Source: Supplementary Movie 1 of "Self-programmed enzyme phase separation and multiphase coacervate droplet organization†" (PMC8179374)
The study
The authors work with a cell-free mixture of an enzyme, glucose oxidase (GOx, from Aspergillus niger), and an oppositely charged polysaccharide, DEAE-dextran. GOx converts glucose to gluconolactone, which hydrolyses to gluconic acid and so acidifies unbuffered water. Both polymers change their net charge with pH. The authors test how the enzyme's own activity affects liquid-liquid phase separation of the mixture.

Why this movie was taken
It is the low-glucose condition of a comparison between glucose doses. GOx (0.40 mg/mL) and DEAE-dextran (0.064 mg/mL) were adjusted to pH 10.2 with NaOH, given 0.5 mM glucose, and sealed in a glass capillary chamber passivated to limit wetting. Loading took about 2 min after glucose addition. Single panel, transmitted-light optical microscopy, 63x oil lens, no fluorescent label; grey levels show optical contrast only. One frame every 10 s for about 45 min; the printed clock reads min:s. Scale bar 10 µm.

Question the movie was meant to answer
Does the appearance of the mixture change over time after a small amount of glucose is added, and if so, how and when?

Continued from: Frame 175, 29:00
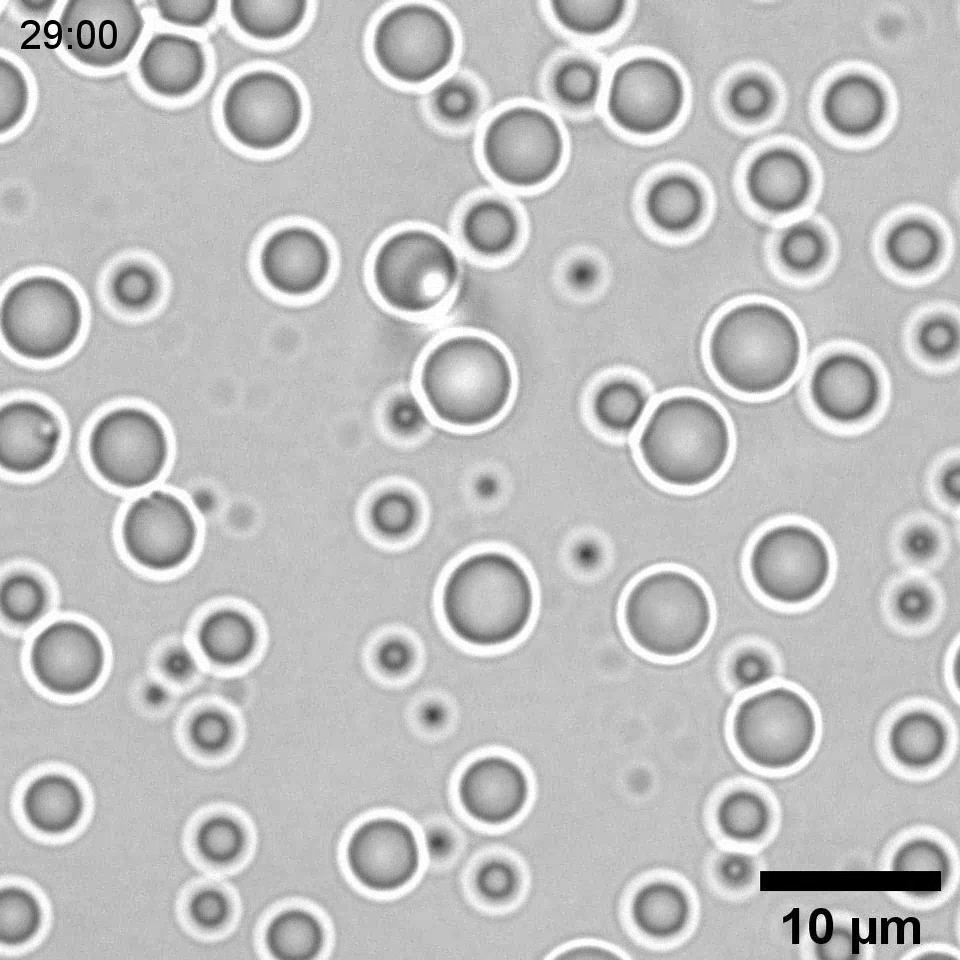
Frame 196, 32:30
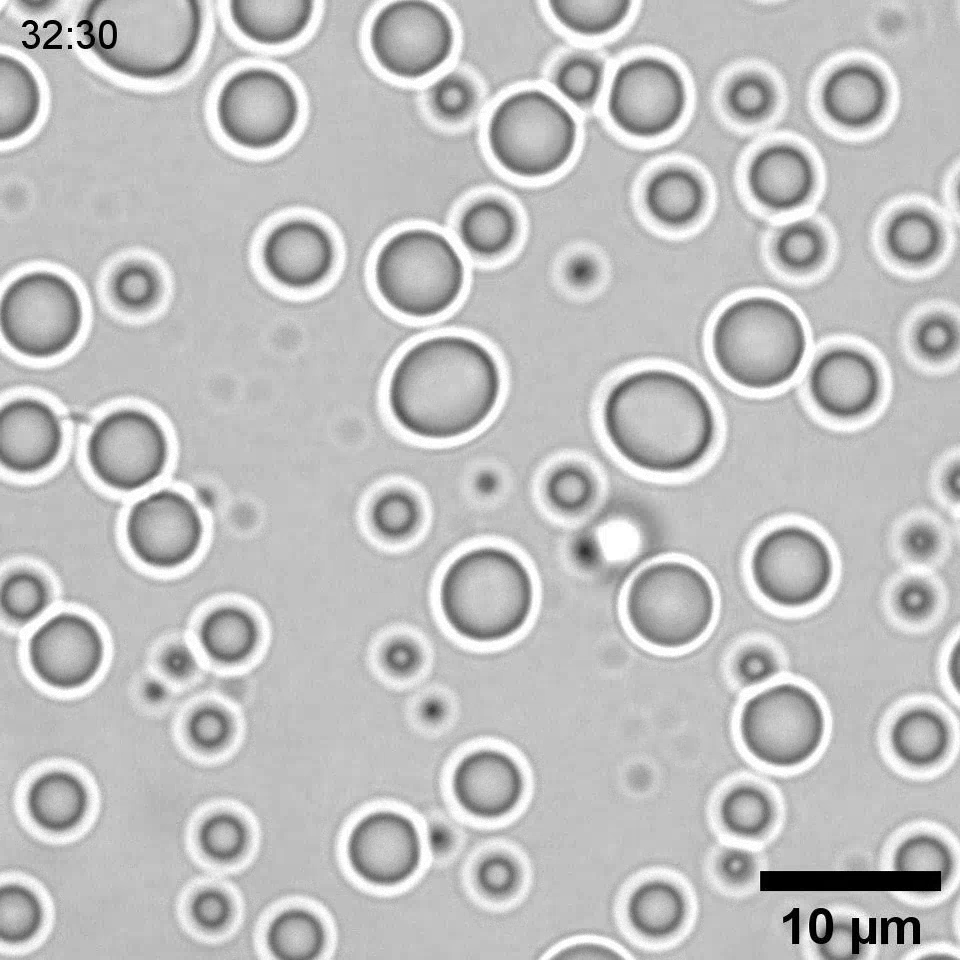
Coarsening of the GOx-DEAE-dextran liquid now involves held pairs that fuse while droplets from suspension touch them. Below the upper-central droplet, a large droplet and its small neighbour touch until suspended material overlies them at 29:40; at 29:50 one oval body, about 6 µm long, replaces them. A second pair, right of centre, is flanked by two suspended droplets at 30:50 and is a single oval at 31:00. Both products are about 5.7 µm in mean width, against roughly 5.1 µm if only the partners' volumes had joined as spheres, so suspended material was probably absorbed too, unless the liquid flattened onto the surface. Such arrivals could bridge pairs whose own contact was stalled by a water film.

Both products stay elongated along the old pair axes, one for over 2 min, which strengthens base pinning over slow, gel-like flow. At upper left, three held droplets fuse in succession without a visible arrival: two join by 30:50, and the product takes in a third by 31:00, so one fusion can set off the next by pressing the new body against its neighbour.

Near the right-hand oval, a small arrival settles by 32:00 without fusing. Unvisited droplets show no steps in size, so condensate still appears to be mainly redistributed, with no visible redissolution.

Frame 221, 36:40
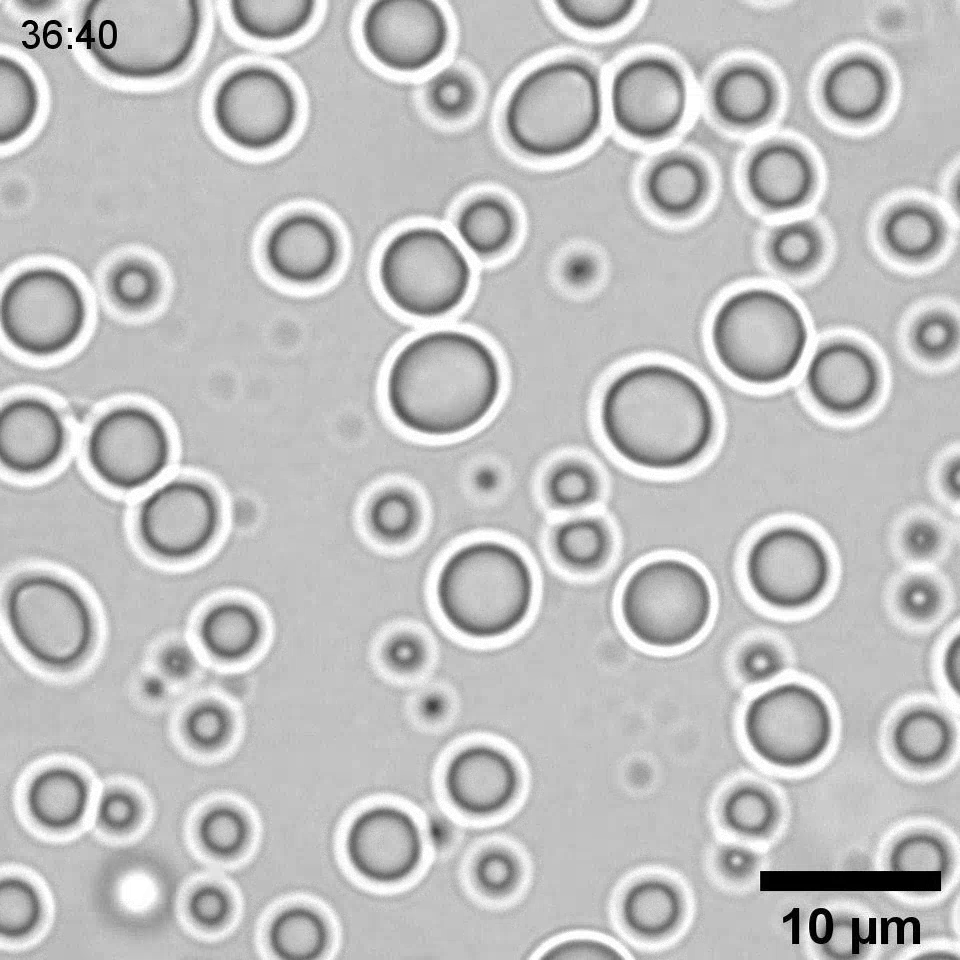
The dense GOx-DEAE-dextran liquid keeps coarsening by two routes: fusion of held neighbours and uptake from suspension. A long-touching pair at upper centre merges between 34:30 and 34:40, and another at left between 35:10 and 35:20. On the left, a large droplet also takes in its tiny neighbour between 34:00 and 34:10 and turns oval toward its site. None shows an arrival over it beforehand, so my bridging idea from 32:30 is not required; slow film drainage may suffice.

The upper-central product is about 5.3 µm in mean width, although its partners' volumes would make a sphere of 5.0 µm, so it probably lies slightly flattened on the surface. All three products stay oval along the old pair axes, and the two earlier ovals remain elongated after about 5 min, again favouring base pinning.

Meanwhile, the small arrival near the right-hand oval gains a neighbour that enlarges by 33:10 as the suspended droplet beside it disappears, and a small upper-right droplet widens from about 2.8 to 3.6 µm after one overlies it at 35:20. Another arrival sticks at lower left without fusing.

Unvisited droplets show no steps in size and nothing visibly redissolves, so pH has probably remained in the condensation window.

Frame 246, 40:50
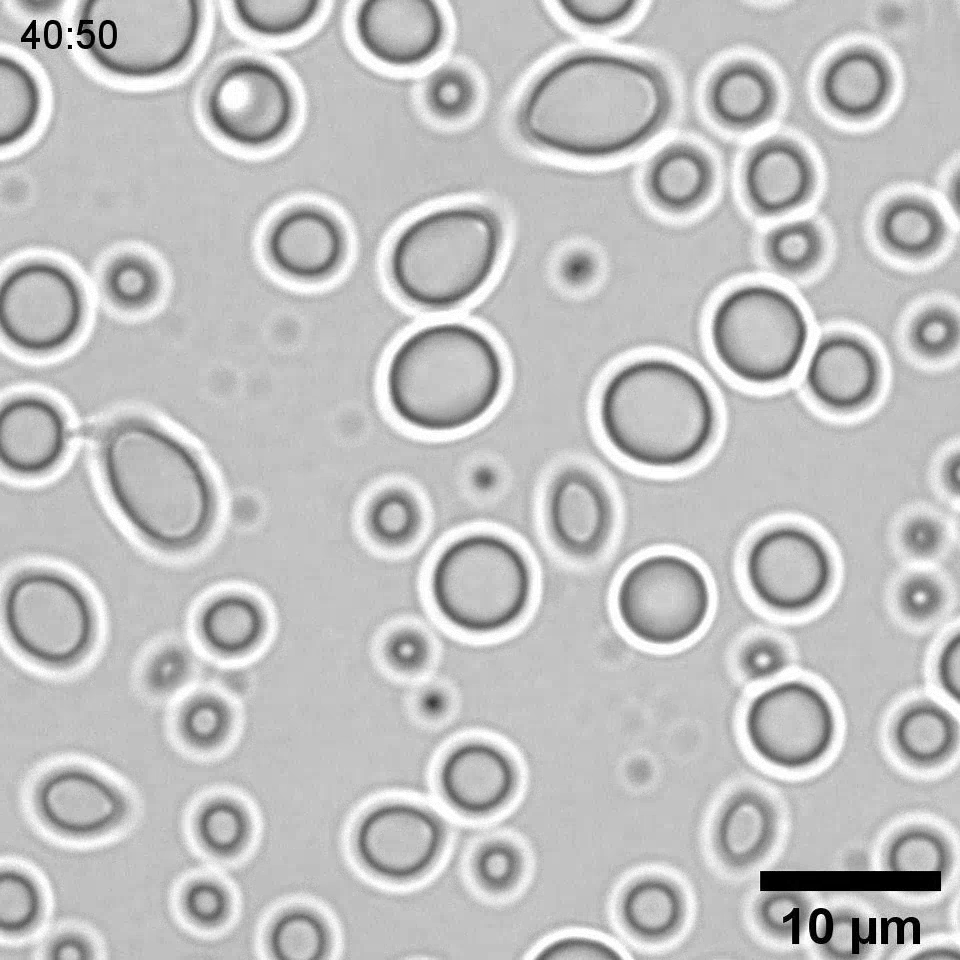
The held GOx-DEAE-dextran droplets now coarsen mostly by fusing with their neighbours. About eight touching pairs or small clusters become single bodies within 4 min, including pairs at centre (by 37:20), lower right (by 38:20), and upper centre and left (both between 39:40 and 39:50). Most had touched for minutes and then merged between samples, so the slow step is probably drainage of the water film between them, and the joining itself is quick.

The products now spread as well as fuse. The upper-central and left ones are about 6.9 and 6.4 µm in mean width, a tenth or more wider than spheres of the combined volumes, whereas fusions around 10:40-18:20 matched theirs more closely. The liquid is probably flattening into partly wetted caps.

Rounding also stalls. The central product is still a narrow oval more than 3 min later, and the pair merged by 40:50 is a teardrop whose faint skirt extends over its small partner's former site, as expected if the old base stays pinned. Adhesion has probably strengthened, although a more viscous, ageing liquid could contribute. The older left-hand oval has rounded slightly, suggesting slow creep, not solidification.

Few suspended droplets remain in view, so supply may be dwindling. Unmerged droplets show no steps in size and nothing redissolves.

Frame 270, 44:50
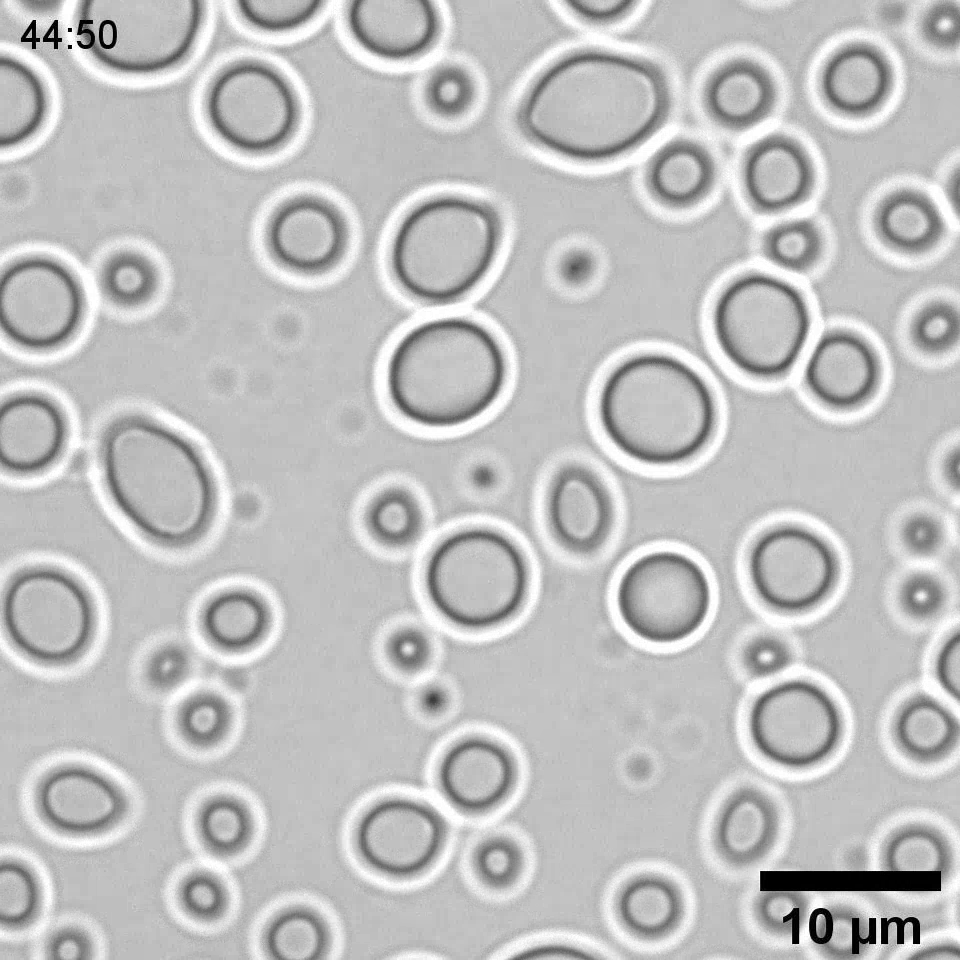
The GOx-DEAE-dextran liquid has almost stopped coarsening: after about eight mergers in the previous 4 min, no touching pair in view clearly merges. The easily fused contacts have probably been used up, and pinned bases hold the rest apart.

Delivery is nearly exhausted. A suspended droplet visits the upper-left held droplet and lies between it and its large neighbour at 41:30; at 41:40 it is gone, and the held one has shifted slightly toward that spot and is a few per cent wider at 41:50, so it was probably absorbed. One new droplet lands in the upper-right corner by about 42:50 and stays.

The remaining change is slow spreading. The teardrop fills out toward its skirt, supporting creep over a pinned base, while the long ovals shorten only slightly. Nearly all held droplets, including the largest, end about 2-5% wider, and one without a visible visitor by about 7%; some lose their round outline and look squarish. Gradual partial wetting is the likeliest explanation, though slight refocusing or unseen uptake could contribute.

Nothing visibly redissolves through 44:50. The acid from 0.5 mM glucose has probably left the mixture inside its phase-separation window, though pH is unmeasured.

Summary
GOx and DEAE-dextran condense into a polymer-rich liquid that persists and coarsens. GOx probably drives this by making gluconic acid: falling pH protonates DEAE-dextran's amines, letting it bind the still-negative enzyme. The movie does not measure pH.

Only very faint, out-of-focus discs are visible at 00:00 and sharp droplets at 00:20, so condensation probably began during loading. Coalescence starts early: two free droplets become one by 01:50, and held droplets grow by absorbing arrivals at 03:20 and 04:20. Droplets stick to a chamber surface while others diffuse above and keep landing, consistent with settling of a denser phase. Held neighbours also fuse, first by 08:30 and more often from about 17:20; one fusion is caught as a pear shape at 18:10 that rounds by 18:20. About eight mergers occur between 36:40 and 40:50, and their products spread wider than spheres of the same volume. Coarsening then nearly stops as few suspended droplets remain, leaving many partly wetted, oval or squarish bodies at 44:50.

Catalysis may have ended early, leaving later changes mainly physical. GOx can strip all the oxygen from a sealed sample without headspace [PMC10343230], but the companion movie with 25 mM glucose goes on to dissolve its droplets, so the small glucose dose is probably what limits the acid here.

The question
Yes: the mixture goes from nearly featureless to droplet-filled, and the droplets persist. Frame 00:00 shows no clear droplets, 01:00 shows scattered ones, 04:30 a sparse held layer, 25:10 a crowded layer of mostly round droplets, and 44:50 larger, often elongated ones. Droplets accumulate by delivery and coarsen by coalescence, and nothing visibly redissolves. In the 25 mM companion movie, droplets also form and coarsen but fade from about 37 min and are almost gone by 40:10, so persistence depends on the glucose dose.

The movie answers clearly how the appearance changes after the first minute, but only partly when it begins, because loading and focus hide the onset. By itself it cannot show that glucose oxidation caused the change: it includes no pH reading or glucose-free control. Total condensate is also unmeasured, since settling fills the focal plane and late droplets flatten.

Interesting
Fusion products rounded within about 10 s at 18:10-21:00, but later ones stayed oval for minutes and covered a tenth or so more width than their volume needs as spheres. Wetting of the surface may increase, or the liquid may become more viscous. I am confident of the shapes and fairly confident of wetting and pinning. FRAP at different ages, side-view contact angles and a different surface coating would separate the two.

Touching droplets often waited minutes before merging, one close pair over 20 min. Slow drainage of the water film or repulsion between charged interfaces could delay them. The delay is clear but its cause is uncertain, and some apparent contacts may be optical. Zeta potential, added salt and fast imaging of droplets brought together with optical tweezers would test this.

Small isolated droplets survived beside large ones from 25:10 to 44:50 without shrinking, so Ostwald ripening appears slow, probably because little polymer dissolves in the dilute phase or interfacial tension is low. I am moderately sure, since some faint bodies could be debris. Labelled polymers would confirm their identity and measure exchange and dilute-phase concentration.

